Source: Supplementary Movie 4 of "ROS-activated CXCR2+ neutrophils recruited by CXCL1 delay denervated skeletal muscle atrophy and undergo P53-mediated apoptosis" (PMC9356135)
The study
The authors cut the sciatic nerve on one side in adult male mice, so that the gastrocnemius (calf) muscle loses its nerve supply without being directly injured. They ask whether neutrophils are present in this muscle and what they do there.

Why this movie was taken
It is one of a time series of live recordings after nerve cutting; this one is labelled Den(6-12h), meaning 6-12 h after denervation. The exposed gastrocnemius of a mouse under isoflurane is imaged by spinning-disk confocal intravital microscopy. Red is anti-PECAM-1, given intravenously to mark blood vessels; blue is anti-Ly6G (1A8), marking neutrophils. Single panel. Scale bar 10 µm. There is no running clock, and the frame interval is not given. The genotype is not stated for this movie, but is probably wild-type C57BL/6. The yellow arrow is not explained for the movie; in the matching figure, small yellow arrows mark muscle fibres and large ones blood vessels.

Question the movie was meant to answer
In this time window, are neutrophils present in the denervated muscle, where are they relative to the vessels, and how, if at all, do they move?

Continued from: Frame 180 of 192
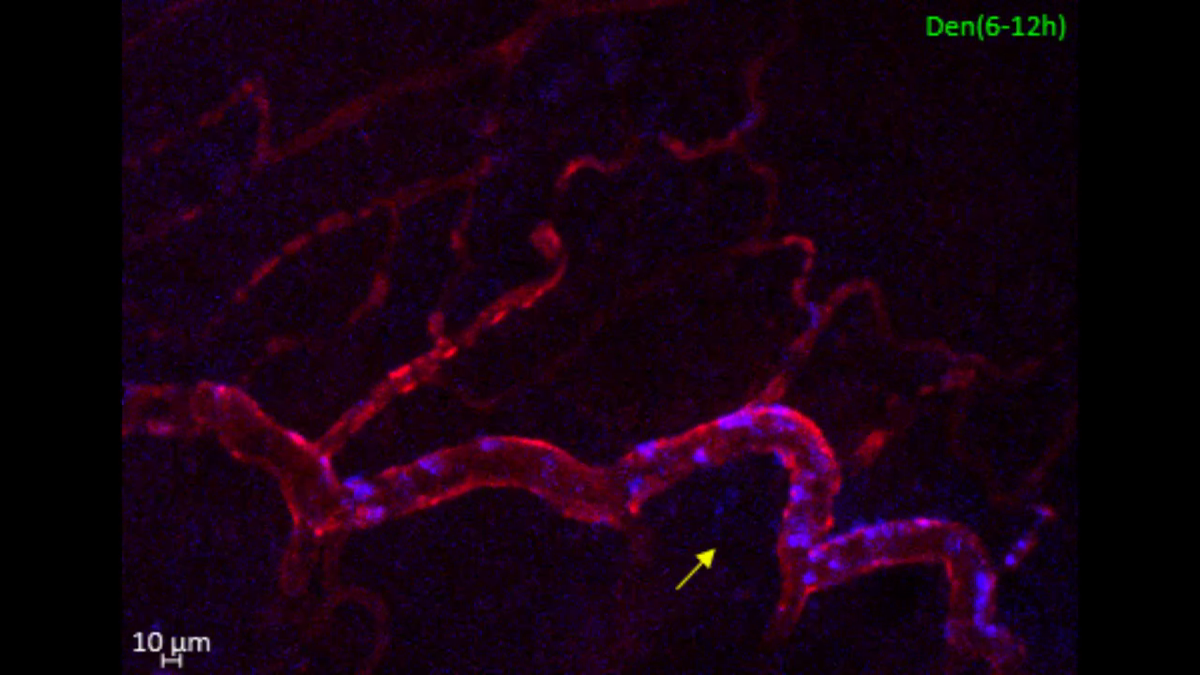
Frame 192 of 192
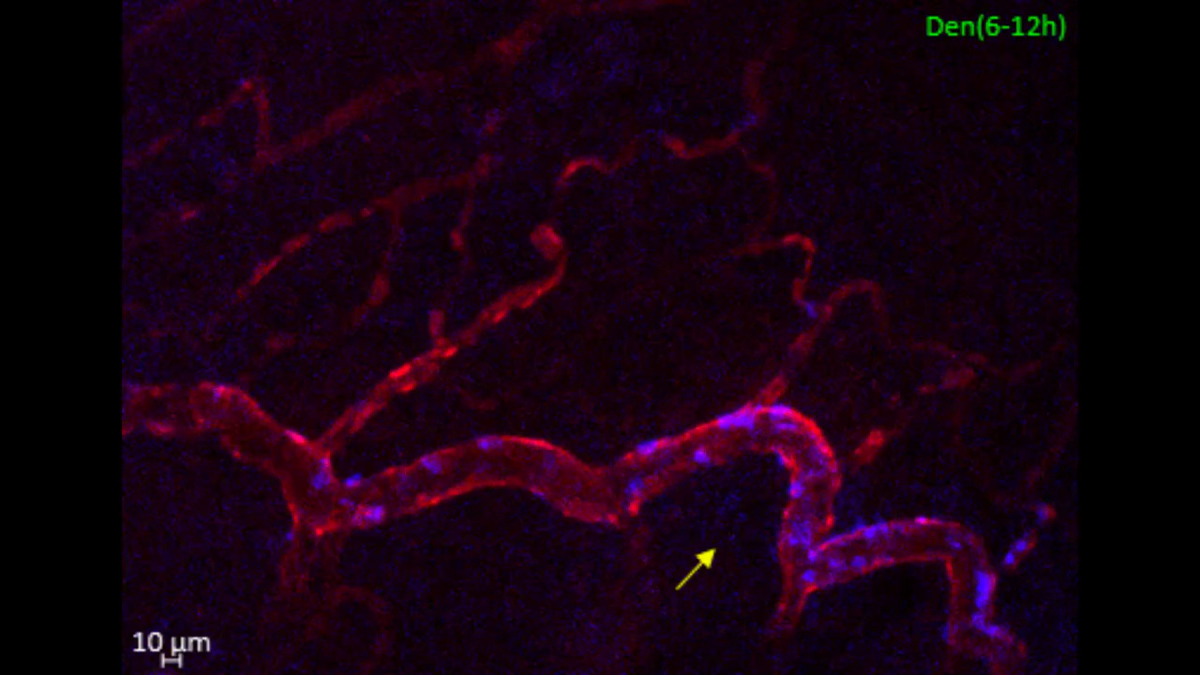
Rolling and arrest are still running side by side as the recording ends. The group short of the oblique junction thins again almost at once, so the newcomer there did not stop against it. From mid-interval, a Ly6G-positive cell sits about 15-20 µm farther on, in the mouth of the junction, and stays to the end; it is probably newly arrested, but has not held for long.

Another neutrophil appears just past the dip and can be followed through the straight stretch for five consecutive frames, in steps of about 20-40 µm. It passes the attached cells without stopping, always away from the bend, as rolling would.

The neutrophil in the thin branch has lengthened past the kink, still crawling outward, while cells in the bend, along the lower limb and in the small side vessel hold. The wall bumps have neither lengthened nor detached, and no neutrophil is seen entering the muscle. In this window the response therefore looks mainly intravascular: rolling, firm adhesion, slow crawling and local shape change, with extravasation unproven. Without an intact-nerve or sham comparison, the movie cannot attribute this to denervation.

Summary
Neutrophils in this muscle bed engage the endothelium of a probable venule by rolling, arresting and slowly crawling, all at once. Rollers move about 5-45 µm per frame from the lower limb through the bend and past the oblique junction; single-frame cells link to a downstream partner about six times as often as to an upstream one, as expected if the vessel drains that way. Several rollers can be followed until they stop: at the bend (frame 24), short of the oblique junction (45), past the bend (106), in the rising segment (117), on the bend cluster (132), at the junction (142) and between bend and dip (158). Some arrested cells then creep a few micrometres, and some sites are vacated, so the population turns over. In two narrow side vessels neutrophils crawl by a fraction of a micrometre per frame, one of them outward from the venule for about 40 µm. In other inflamed venules, selectins support rolling and β2 integrins with ICAM-1 and other ligands support arrest; these molecules were not tested here. No neutrophil was seen completing a crossing into the muscle.

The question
Yes, neutrophils are present, and nearly all lie within or along the PECAM-1 outline. Recordings of what appears to be the same vessel show almost none at the start of 0-2 h and more at 2-3 h and 3-6 h, so they accumulate over hours; within this movie the attached number changes little. They hold, roll or crawl. The frame interval is unknown, so speeds cannot be given, but rollers cover tens of times more ground per frame than crawlers, which separates the two. Crossing is unresolved: bumps on the lower limb's wall do not grow or detach, and the faint streak near the arrow stays in place in a region that already gave diffuse signal at 0-2 h, so it may be tissue background. The earlier recordings are a time series, not an intact-nerve or sham control. Surgical exposure alone can support leukocyte adhesion in muscle venules [PMC3203087], so adhesion cannot be assigned to denervation rather than surgery, exposure or antibodies.

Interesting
Adhesion is uneven along one vessel. Neutrophils concentrate around the bend and lower limb, while the segment beyond the oblique junction and the oblique branch hold few. I am fairly sure of the pattern, less of its cause: local ICAM-1 or selectin display, or lower shear. Map flow with beads and label these molecules in vivo.

Neutrophils crawl in narrow vessels: one leaves the bend along a thin branch, and one or two beside the lower limb advance about 15-20 µm toward the venule and end as two bodies. I am confident of the movement, less of whether they are inside or just outside the lumen. In infected skin, elongated neutrophils crawl to and fro inside capillaries using β2 and α4 integrins, with impaired perfusion [PMC4192594], and crawling against flow needs ICAM-2 in cultured endothelium [PMC10503216]. Plasma and red-cell tracers, depth-resolved imaging and integrin or ICAM-2 blockade, with sham muscle, could test both flow and mechanism.

The lower-limb wall cells and bumps lie at or slightly past the PECAM-1 line from early on. In inflamed cremaster, neutrophils can stay between endothelium and basement membrane for over 20 min [PMC6456621]. I have low confidence that this happens here; a basement-membrane label in three dimensions would decide.

